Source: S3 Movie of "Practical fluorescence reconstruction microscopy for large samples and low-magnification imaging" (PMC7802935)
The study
The authors train a convolutional neural network (U-Net) on matched transmitted-light and fluorescence images of cultured cells. The network then predicts a fluorescence image from a transmitted-light image alone, and the authors test how useful such predictions are for everyday cell biology analyses.

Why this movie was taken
It is part of the tests on fine structures. The cells are human umbilical vein endothelial cells (HUVECs) stably expressing VE-cadherin tagged with mCitrine (a YFP), a reporter of a cell-cell junction protein, imaged live with a 20x objective. No treatment is described. The frames show four panels: grey, the DIC image; green, apparently the measured VE-cadherin fluorescence (ground truth); red, apparently the network's prediction from the DIC image; and apparently the green-red overlay, where yellow means both signals coincide. The caption lists only the first three, so the colours are inferred from the paper's other figures and movies. Each panel is 890 µm wide; frames are 20 min apart, and the printed clock runs from 00:00 to 01:00 (four frames, 1 h).

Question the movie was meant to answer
How does the VE-cadherin signal predicted from DIC images compare with the real fluorescence, in which parts of the cells, and over time?

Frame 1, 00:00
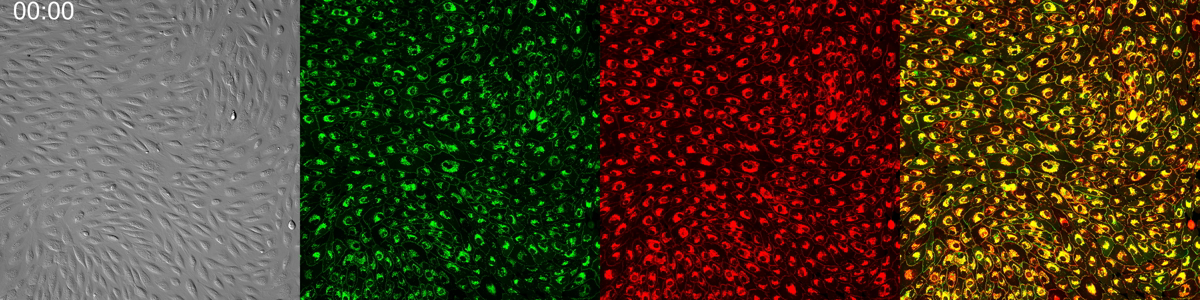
The endothelial cells form a nearly confluent monolayer, mostly elongated and locally aligned in the DIC image. Endothelial cells generally seal to one another with VE-cadherin, which binds its counterpart on the neighbour and couples through catenins to actin; junctions are continually remodelled as the protein is made, delivered, internalised and recycled. Here VE-cadherin-mCitrine outlines many cells with thin, mostly continuous borders, so junctions are established. Its strongest signal, however, is a crescent or ring around a dark nucleus, probably tagged protein in the ER, Golgi and endosomes, perhaps enlarged by overexpression.

The experiment asks how much of this distribution can be inferred from cell structure alone. The prediction already recovers the perinuclear pools well, plausibly because nuclei and organelle-rich cytoplasm create DIC contrast. Many borders coincide too, but others are dominated by the measured or predicted signal. Some cells have more measured cytoplasmic signal than predicted, probably reflecting expression differences that DIC cannot reveal. Two rounded, high-contrast cells are instructive: one is bright in both signals, while the other, beside a small gap, is predicted bright but has much less measured reporter. They may be dividing or dying; one frame cannot distinguish these, but rounding evidently does not specify VE-cadherin content.

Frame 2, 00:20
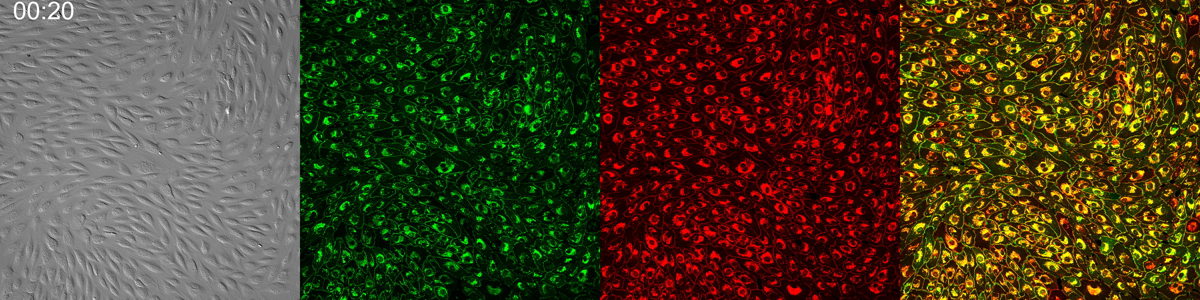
The monolayer stays cohesive while its cells migrate: they move by about 11 µm (median) in 20 min, a plausible speed for endothelium, and most neighbours keep their contacts. The motion already includes local shear, as the large binucleate cell in the close-up moves about 10 µm one way along the cell axis while some cells just below it move 8–11 µm the other way. Sliding without separating fits junctions that remodel continuously; in other migrating endothelium, small lamellipodia at lateral junctions allow relative movement and seed new VE-cadherin contacts (PMC5738342).

The prediction follows the displaced crescents and rings because it reads each DIC image anew, and it places most borders about as well as at 00:00. It misses a change in strength: measured reporter rises by about a fifth along borders, while perinuclear pools stay level and predicted borders hardly brighten. The thin cytoplasm beside the borders rises equally, so the change need not be junctional enrichment; cell flattening or a small focus shift could do it.

The rounded cell beside the gap has probably respread and covered it: a ring around a dark nucleus is predicted there, still with little measured reporter. A companion film of the same field with labelled nuclei shows its condensed chromatin replaced by a bright two-lobed nucleus, so mitotic exit is likely. The other rounded cell persists.

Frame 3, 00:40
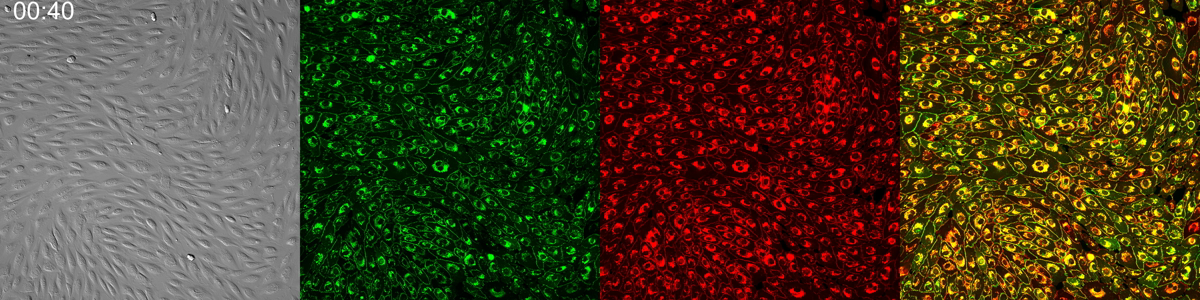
The monolayer keeps shearing. In the close-up the large binucleate cell moves another 10 µm in the same direction, while a neighbour just below it moves about 12 µm the opposite way; other cells below move less, so the opposed streams are short and local. Most neighbours keep continuous VE-cadherin borders, so junctions evidently slide or remodel fast enough to keep up.

In places they do not. One gap in the close-up has widened to about 1,000 µm², the slit beside the strongly expressing cell has lengthened, and the largest gap, about 2,000 µm², has opened outside the close-up; each was small or absent at 00:20. F-actin in a companion film of the same field is also missing there, so these are true openings rather than cells with little reporter. Pulling by contractile, migrating cells probably opened them. Predicted signal is low in the same places, so the prediction recognises cell-free space.

At least four cells have newly rounded and are bright in both signals, because rounding concentrates reporter into a smaller, thicker profile. They do not share one cause: in the companion nuclear film one holds a compact chromatin plate, as in metaphase, while another has only a small, very bright nucleus, which may be mitotic or dying. Similar VE-cadherin signals therefore cannot separate these states.

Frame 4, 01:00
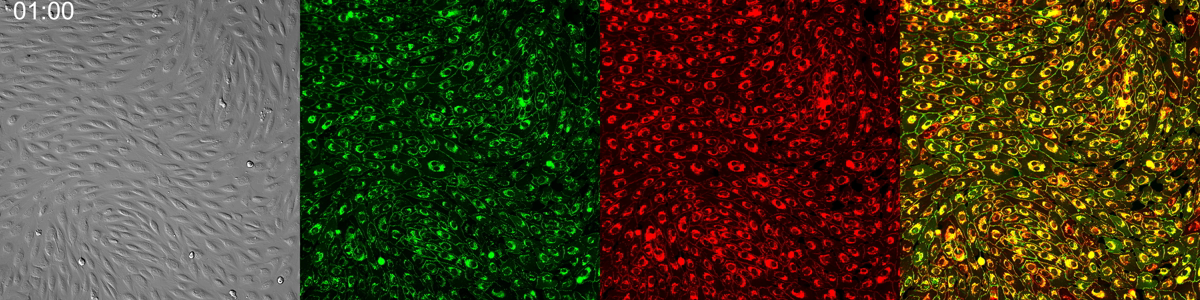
The monolayer is losing continuity locally while repairing elsewhere. Cells keep shearing, some neighbours moving oppositely by roughly 10–15 µm, and a cluster of gaps has opened or enlarged in the close-up, two of them to 600–800 µm². Reporter at these sites was mostly but not always low beforehand, so weak expression does not clearly mark where the sheet fails. Repair is equally visible: the widest close-up gap of 00:40 has about halved, the slit beside the strongly expressing cell has narrowed and the largest gap outside the close-up has shrunk, so cells can re-cover substrate within 20 min. Total gap area still grows by about a third. The prediction marks nearly all gaps, but also a few where F-actin in the companion film shows cells.

At least five more cells have rounded, one in the close-up, all bright in both signals. Their fates are mixed. The cell with a chromatin plate at 00:40 is no longer rounded, and the companion nuclear film shows two separating chromatin masses, so it has divided. Another cell rounded at 00:40 now blebs around one small, bright nucleus, more like death. The newly rounded close-up cell lacks condensed chromatin, so mitosis is not supported there.

Over the hour, perinuclear pools match best and borders less well. The same cells stay over- or under-predicted, supporting lasting expression differences that DIC cannot reveal.

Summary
Endothelial cells form a sheet by binding VE-cadherin to VE-cadherin across their borders. In other work, this link couples to actomyosin, and small lamellipodia at junctions seed new VE-cadherin contacts so that cells can move past each other (PMC5738342). At 00:00 the HUVECs are nearly confluent, elongated and locally aligned. The reporter outlines many borders but is strongest in perinuclear crescents and rings, probably secretory and endosomal pools. Cells move about 10 µm per 20 min throughout, and from the first interval some neighbours move oppositely while most borders stay continuous, so junctions evidently slide or remodel at that pace. Continuity fails locally: the gap beside a rounded cell closes by 00:20, but gaps of about 1,000 and 2,000 µm² are open by 00:40. By 01:00 these shrink while a new cluster opens or enlarges. Traction probably exceeds junction repair in those places. Rounded cells become more numerous at 00:40 and 01:00. Companion films of the same field show mixed fates: one cell forms a chromatin plate and divides, another blebs around a small bright nucleus, and others remain unresolved.

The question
The movie answers this partly. In all four frames the prediction matches best in perinuclear pools and follows them as cells move. Borders match less closely in intensity (correlation about 0.67–0.69 away from the pools, against 0.81–0.84 around nuclei), but their positions are largely recovered: about 83% of measured border signal has a predicted border within 3 µm, against about 42% by chance, with little change over the hour. From 00:20 measured borders brighten relative to the pools more than predicted ones do. Nearly all gaps at 00:40 and 01:00 are predicted, with a few false ones. Expression level is captured only partly: measured and predicted perinuclear signal correlate at about 0.5–0.6 across cells, the same cells remain over- or under-predicted, and a rounded cell at 00:00 is predicted bright despite little reporter. DIC thus reveals where reporter usually lies better than how much a cell contains. Overall correlation slips from 0.86 to 0.82, but four frames at 3 µm sampling cannot show whether that is real drift.

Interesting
Neighbouring cells move in opposite directions while mostly staying joined. HUVECs on grooved substrates form antiparallel streams that need intact junctions, whereas on flat ones they show only local coordination (PMC9120158). Here neighbours moved together more often than chance, and opposed pairs were no commoner than chance, so the shear is real but local. Velocity mapping and junction photobleaching, with and without myosin inhibition, would test whether faster VE-cadherin exchange accompanies it.

Gaps open while others close within 20 min. In other HUVECs, gaps form where junctions break down and actin-rich protrusions restore contact (PMC9675837). Weak adhesion could favour opening, but untagged VE-cadherin is invisible and reporter was not always low at the sites. The rise in rounded and blebbing cells makes imaging stress possible. Staining total VE-cadherin, traction microscopy and an unilluminated control would help separate these explanations.

Measured borders brighten after 00:00, but the cytoplasm beside them brightens in proportion. Flattening or a small focus shift therefore explains it as well as junctional recruitment; confidence in recruitment is low. Confocal stacks with a membrane reference marker would separate them.

